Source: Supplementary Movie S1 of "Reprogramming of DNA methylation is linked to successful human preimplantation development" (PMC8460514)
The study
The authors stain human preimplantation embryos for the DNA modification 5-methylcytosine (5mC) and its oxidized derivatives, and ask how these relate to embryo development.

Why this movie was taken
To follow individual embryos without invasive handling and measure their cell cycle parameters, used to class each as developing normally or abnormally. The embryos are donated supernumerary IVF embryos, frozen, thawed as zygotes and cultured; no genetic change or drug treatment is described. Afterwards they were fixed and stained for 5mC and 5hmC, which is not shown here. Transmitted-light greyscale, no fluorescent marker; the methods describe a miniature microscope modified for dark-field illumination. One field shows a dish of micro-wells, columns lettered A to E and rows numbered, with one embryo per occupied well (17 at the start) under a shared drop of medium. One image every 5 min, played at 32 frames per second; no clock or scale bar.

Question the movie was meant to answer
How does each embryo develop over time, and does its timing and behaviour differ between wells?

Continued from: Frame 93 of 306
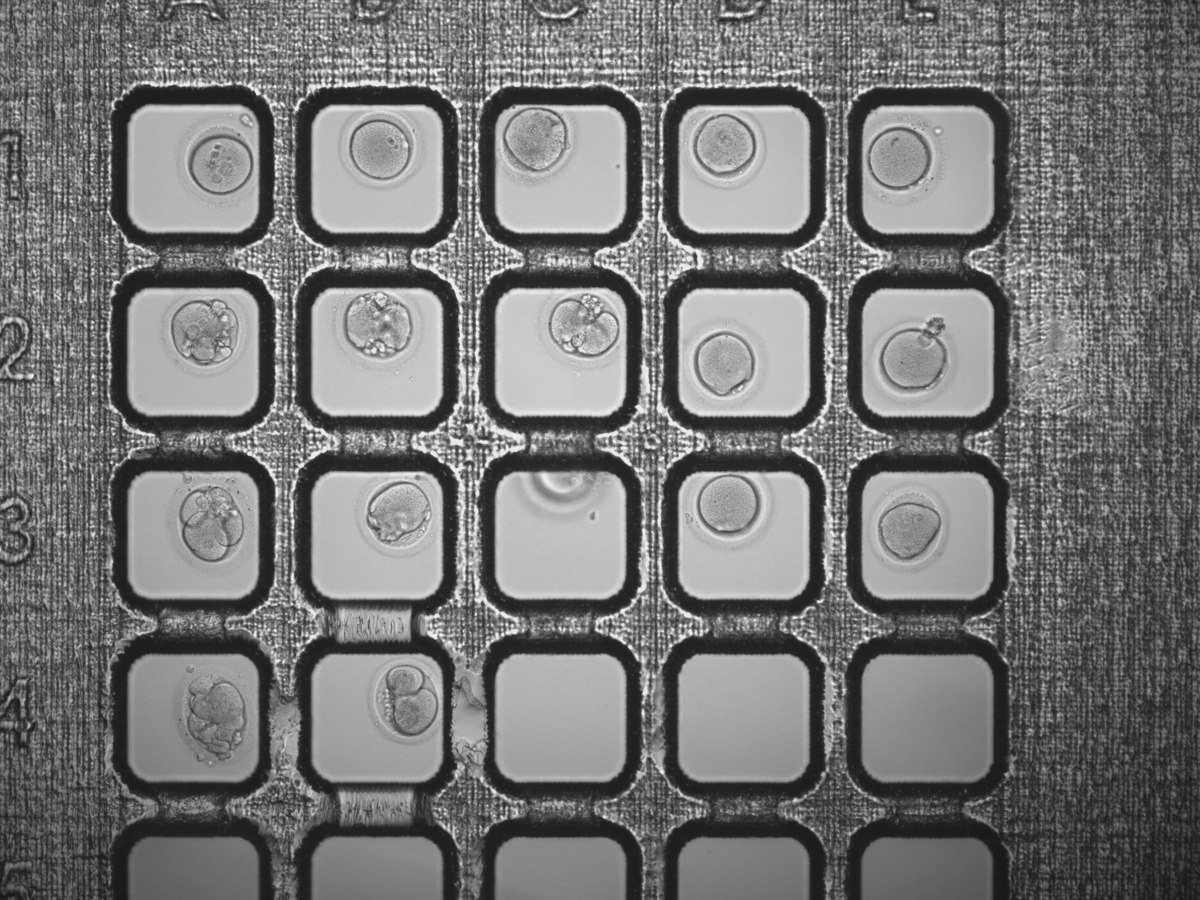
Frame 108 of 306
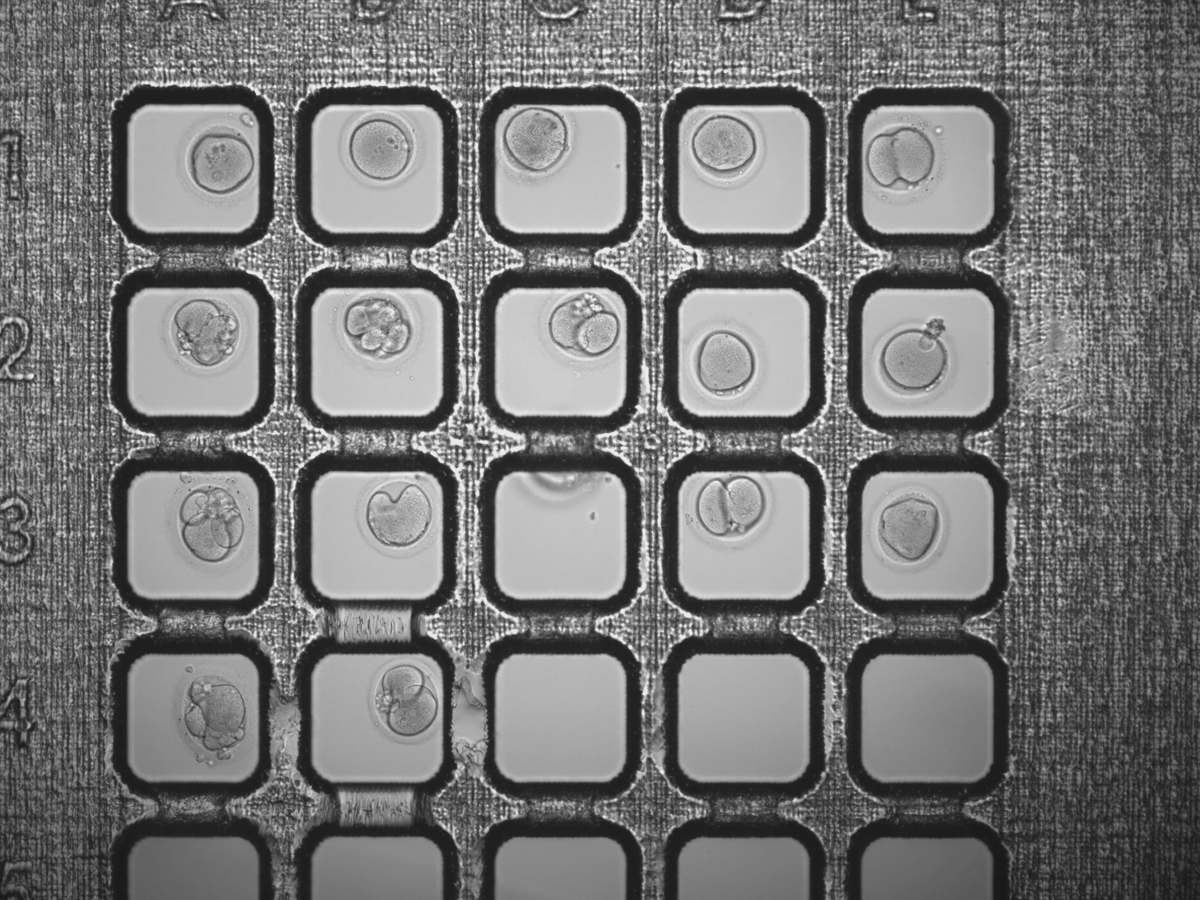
Two zygotes now make clean, symmetrical first cleavages, showing that this cohort can divide without shedding cytoplasm. D3 elongates by about 500 minutes and is two similar cells by 520; E1 goes from one cell to two between 520 and 540. Both divide roughly three hours after their pronuclei faded, near the 2.3 to 3 hours typical of other human embryos (PMC7676704), and with no long ruffling beforehand, as expected if a bipolar spindle positions one contractile ring.

A1 now enters mitosis: its largest rounded body, which holds nucleolus-like spots, disappears between 480 and 485 minutes, and the cortex immediately loses its round outline. The smoother bodies remain, so they are probably vacuoles.

B3's blebs retract or stay behind as small fragments, and its surface smooths by about 500 minutes, so that activity was largely reversible. A new notch then deepens steadily into a heart shape and could be a one-sided cleavage furrow, though not yet complete. B2 resolves into several rounded bodies by 500 minutes, suggesting a multi-way cleavage, perhaps from a multipolar spindle; some may be anucleate. C2 settles as two large cells with fragments beside them. E3 remains angular and undivided.

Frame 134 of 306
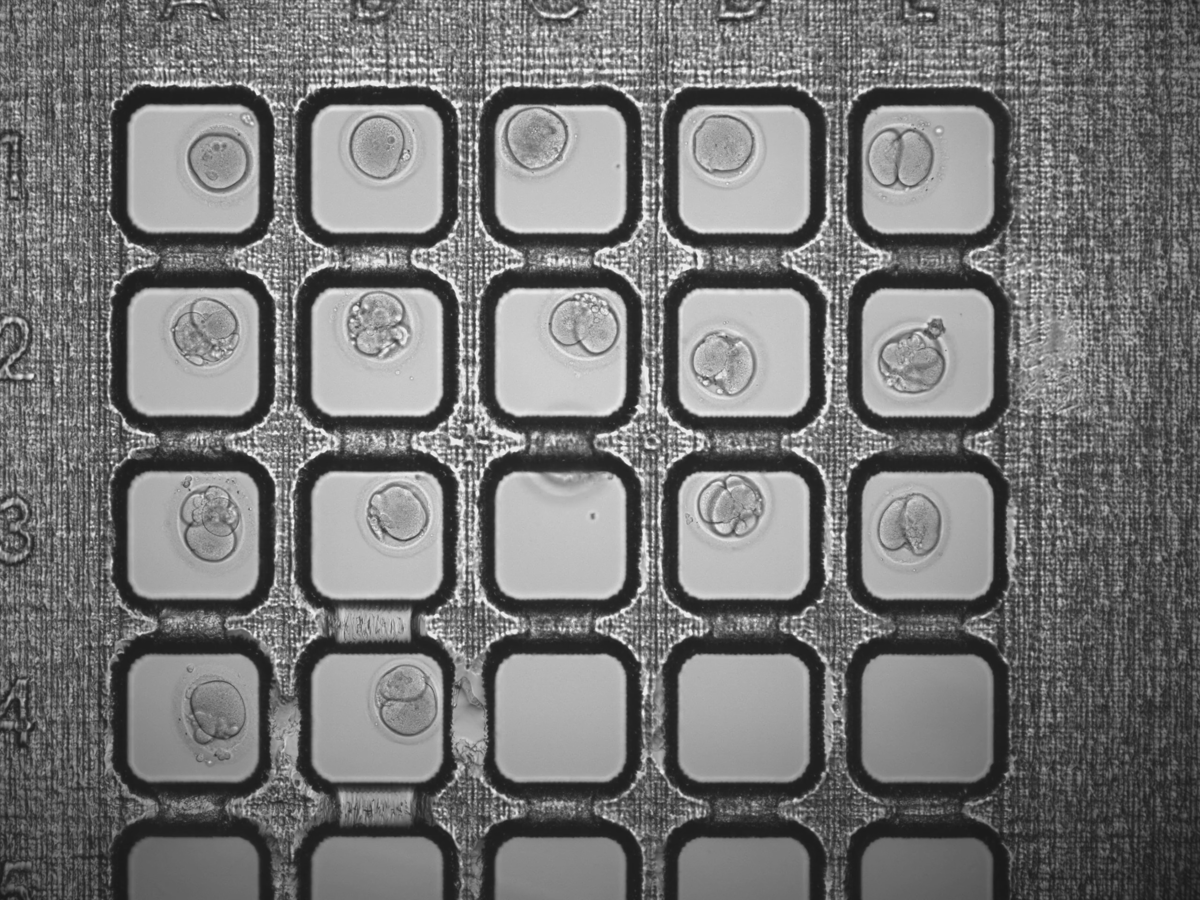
D3 overturns my clean-cleavage reading: its two cells form evenly, but by about 555 minutes one buckles and blebs, and by 620 the embryo is several rounded bodies. The dividing line itself was orderly, so the instability follows cytokinesis; a rapid second division is less likely so soon. E1 keeps two smooth cells, a useful contrast.

Three more zygotes cleave. E3 stays angular until about 620 minutes, notches at 630 and is two cells by 640, some three hours after its pronucleus faded; one cell is then creased. D2 folds from about 615 minutes, indents from one side by 635 and is splitting with fragments at 665, more than four hours after its pronuclei faded, which is slow. In E2, creases spread inward from the clear vacuole and the opposite cortex from about 580 to 600 minutes and leave several lobes, so the vacuole may have misdirected the furrow.

B3's furrow does not give two equal cells; one large round cell remains beside small bodies, so it probably regressed. A2 and A4 consolidate into fewer, larger bodies, possibly reabsorbing fragments. D1's central body fades at about 625 to 630 minutes, suggesting late envelope breakdown.

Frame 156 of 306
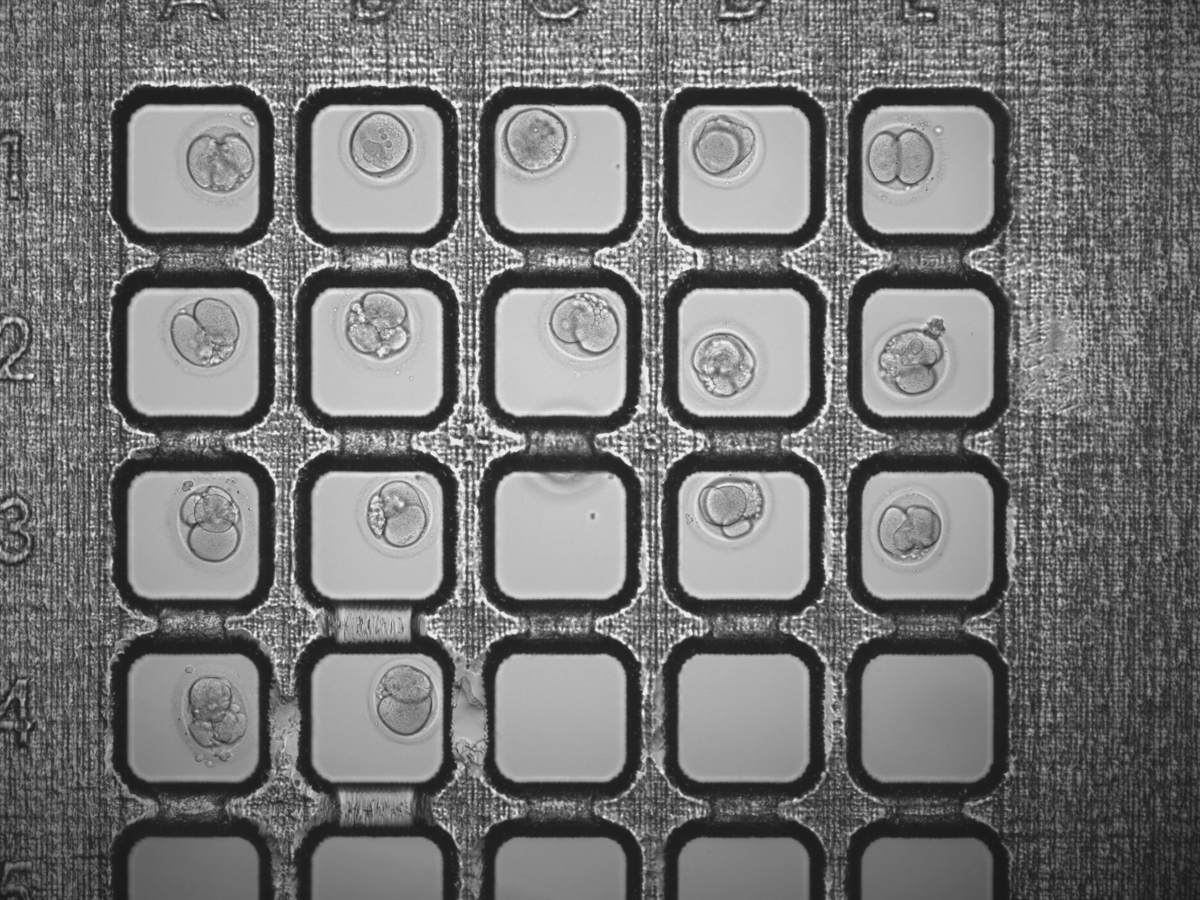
Mitotic exit reaches two late zygotes. A1 stays a smooth single cell until about 760 minutes and is split by several creases at 775, probably into at least three lobes, nearly five hours after its pronucleus disappeared. Its smaller rounded bodies last right up to the furrow, so they were vacuoles rather than supernumerary pronuclei; whether its spindle was multipolar cannot be seen. D1 also breaks its single outline between 755 and 775 minutes, a little over two hours after its central body faded. One large round mass appears with smaller bodies wrapped around it, which suggests unequal cleavage or overlapping cells.

B3's one large cell finally partitions: a boundary crosses it from about 765 minutes and two cells lie beside its fragments by 775. E3's creased daughter extrudes a large lobed bleb by 685–700 minutes, then the embryo rearranges into several bodies, while D3's blebbed pieces round up into about three smooth bodies. A4 breaks up again around 740 minutes. A2 and E2 resolve larger cells beside clustered fragments.

B1 flattens on one side from about 700 minutes and an irregular fold spreads across its surface without dividing it, so its cortex is contracting or collapsing locally. E1 keeps two smooth blastomeres; C1 has not cleaved.

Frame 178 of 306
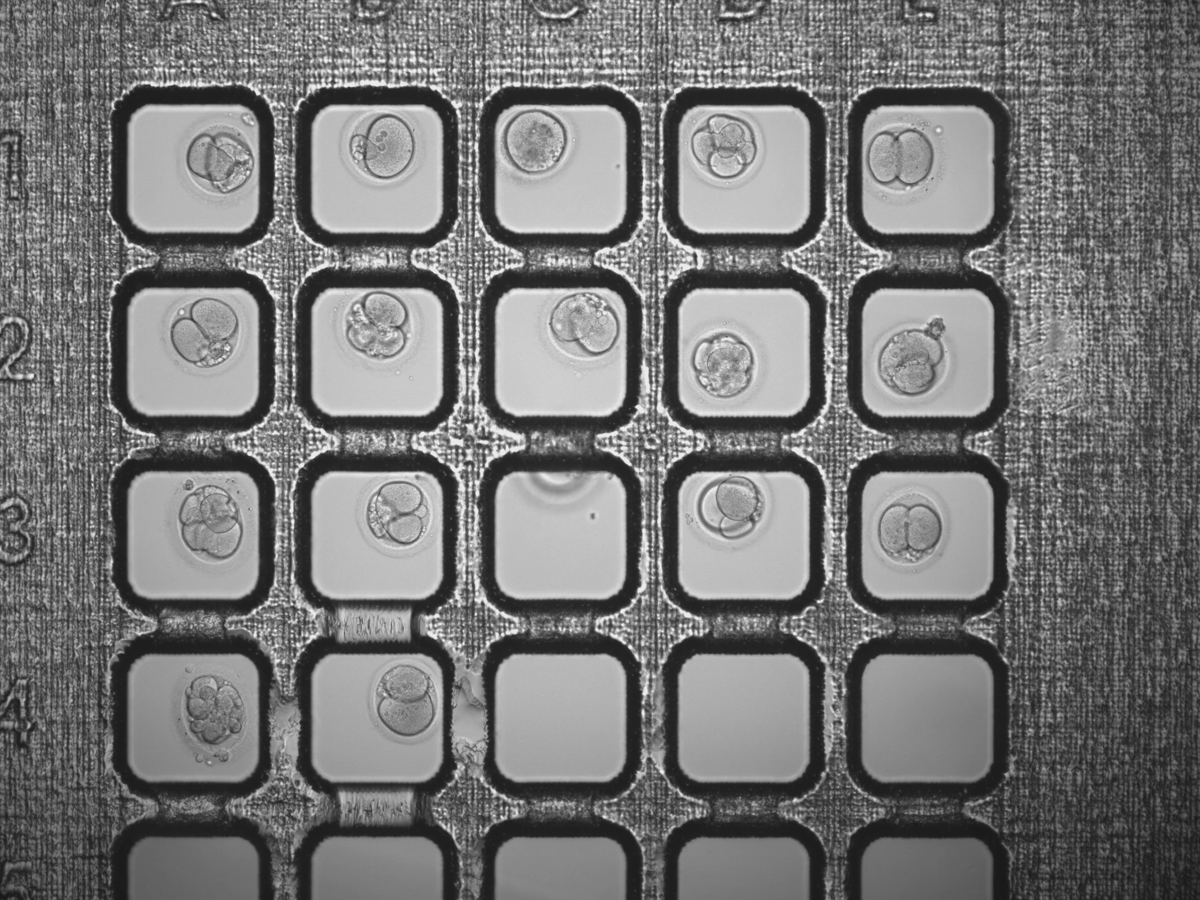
The embryos move further out of step: A3 enters what is probably its second round of division while others are still finishing their first. A3's large blastomere stays round until about 865 minutes and is furrowing by 885, roughly 12 hours after first cleavage, a plausible second human cell cycle.

D1 corrects my last note: it was still one folded cell, which notches deeply from one side by 810 minutes and becomes about four rounded bodies by 850–885. Such direct multi-way cleavage could reflect a multipolar spindle.

B3's two cells round up and move apart beside the fragments by 850 minutes, favouring recovery after a regressed furrow. B1 becomes oval and its folded surface is gathered into a small body on one side, yet its rounded vacuole-like structures persist, so cytoplasmic extrusion is likelier than mitotic cleavage.

E3 and A1 consolidate into larger cells, suggesting reversible cortical instability, whereas A4 breaks into many small bodies. E1 remains two smooth cells. C1 remains undivided, and clear round bodies gather under one side of its cortex, which fits vacuolation of a failing cell.

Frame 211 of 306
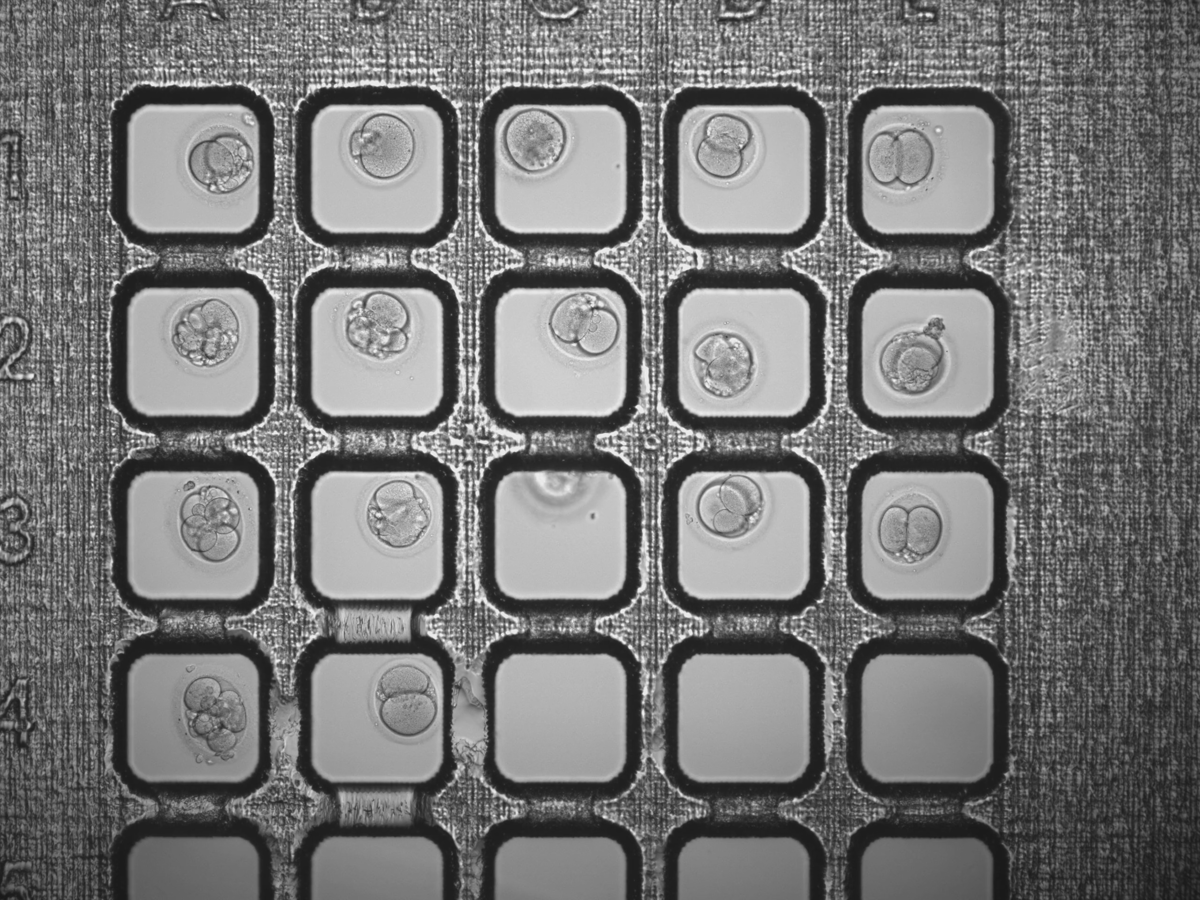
Several embryos now undo their partitions, so a visible cleft here does not guarantee finished cytokinesis. B3's two cells lose the boundary between them by about 910–920 minutes and form one rounded mass by 940, which creases again by 1050. My recovery reading was therefore premature: furrow regression is likeliest, although blastomere fusion is possible, and either could leave two nuclei in one cytoplasm. D1's four or so bodies merge into two large cells by about 995 minutes, so several were probably transient lobes. Reabsorption of a cell after cleavage is known from other human embryos as reverse cleavage (PMC4074839).

A2 goes the other way. One large cell breaks up from about 925 minutes and the other from about 975, leaving many small bodies by 1020. Coming about 10 to 12 hours after the egg first broke up at 300–330 minutes, this suggests a failed or fragmenting second mitosis.

A4 regroups into fewer, larger bodies, and B1 draws most of its protrusion back in and rounds up. C3, blurred for hours as a smooth disc, becomes uneven within about 10 minutes near 1045, so it may be starting to divide or fragment. B4, C2, E1 and E3 keep two large cells, probably in interphase, while C1 remains undivided.

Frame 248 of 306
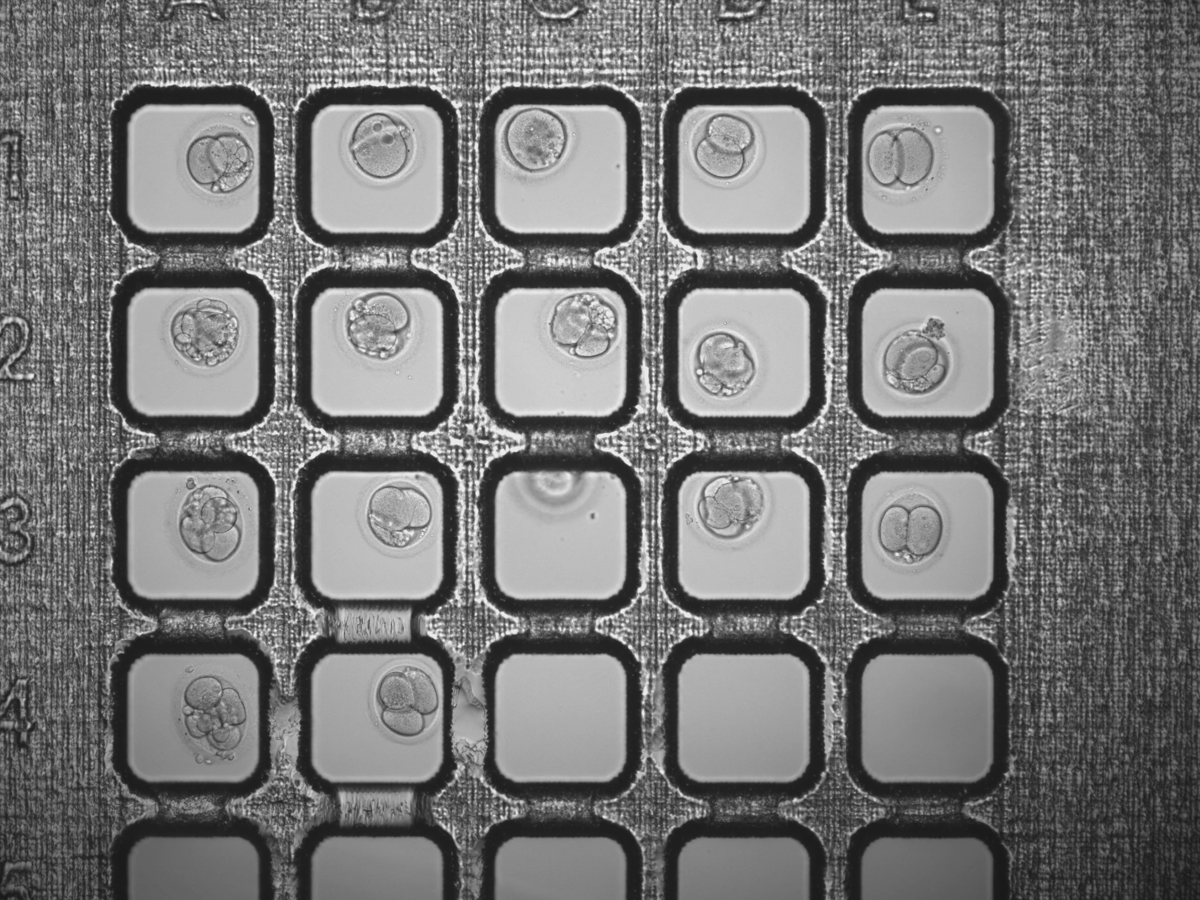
Second mitoses now reach several two-cell embryos. In B4 the smaller blastomere partitions first, at about 1060–1070 minutes, into two bodies that overlap, and the larger one furrows at 1090–1105 into two equal cells. Three cells stay clearly visible with a further outline behind one of them, so B4 probably has four cells, its sisters having divided about 35 minutes apart and 11 to 12 hours after first cleavage, close to the typical human second cycle (PMC7676704).

C2 starts dividing too: new clefts appear by 1140 minutes, then much of one side becomes a granular cluster of fragments beside a smaller cell, suggesting a cytokinesis that sheds cytoplasm. D3's smooth rounded bodies, about three with one out of focus, last until about 1205 minutes and are creased and lobed by 1235, probably at their second mitosis. C3's blurred image shows two lobes by about 1100 minutes, so it has probably partitioned as well.

B3 smooths into one large cell with fragments by 1140 minutes, then indents again by 1235, as expected if repeated contraction or mitosis follows failed cytokinesis. B1 gains a cleft-like band with small bodies from about 1100 to 1130 minutes, perhaps a late first furrow or a surface fold. E1 and E3 remain two-celled; C1 has not cleaved.

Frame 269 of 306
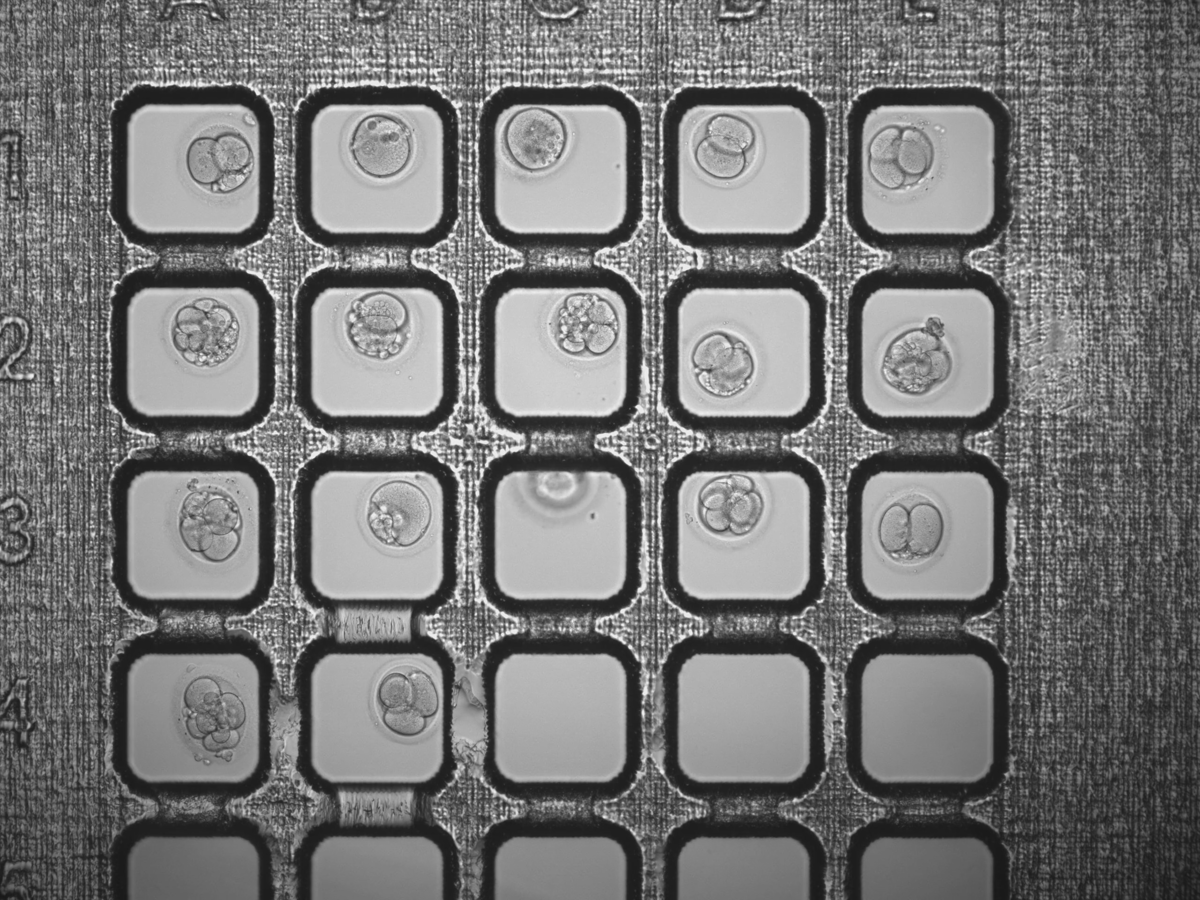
The second round of division continues, and E1 shows its most orderly version. Its two smooth blastomeres last until about 1305 minutes; one has divided by 1310 and the other by 1315–1320, leaving four smooth, partly overlapping cells. The sisters therefore divide within about 10 minutes of each other, some 13 hours after first cleavage, so both cell cycles ran almost in step. D3's creases resolve into large lobes by 1270 minutes and at least four rounded cells by 1340, supporting a real second mitosis despite its earlier blebbing.

C2 shows the opposite outcome: its remaining large cell creases from about 1245 minutes and breaks into many small bodies by about 1305 beside two persisting cells, probably by runaway cortical pinching during attempted division. E2's big rounded cell creases from about 1260 minutes and becomes several lobes beside a granular cluster by 1340, and D2 becomes three-lobed; both intervals fit second mitosis, but separation is unproven.

B3's indentation relaxes into one smooth cell beside fragments, again favouring cortical contraction or failed cytokinesis. B1's band shifts toward its edge without partitioning the cell, weakening my late-furrow suggestion, and a round body with nucleolus-like spots, probably a nucleus, is now clear. B4's cells keep stable outlines.

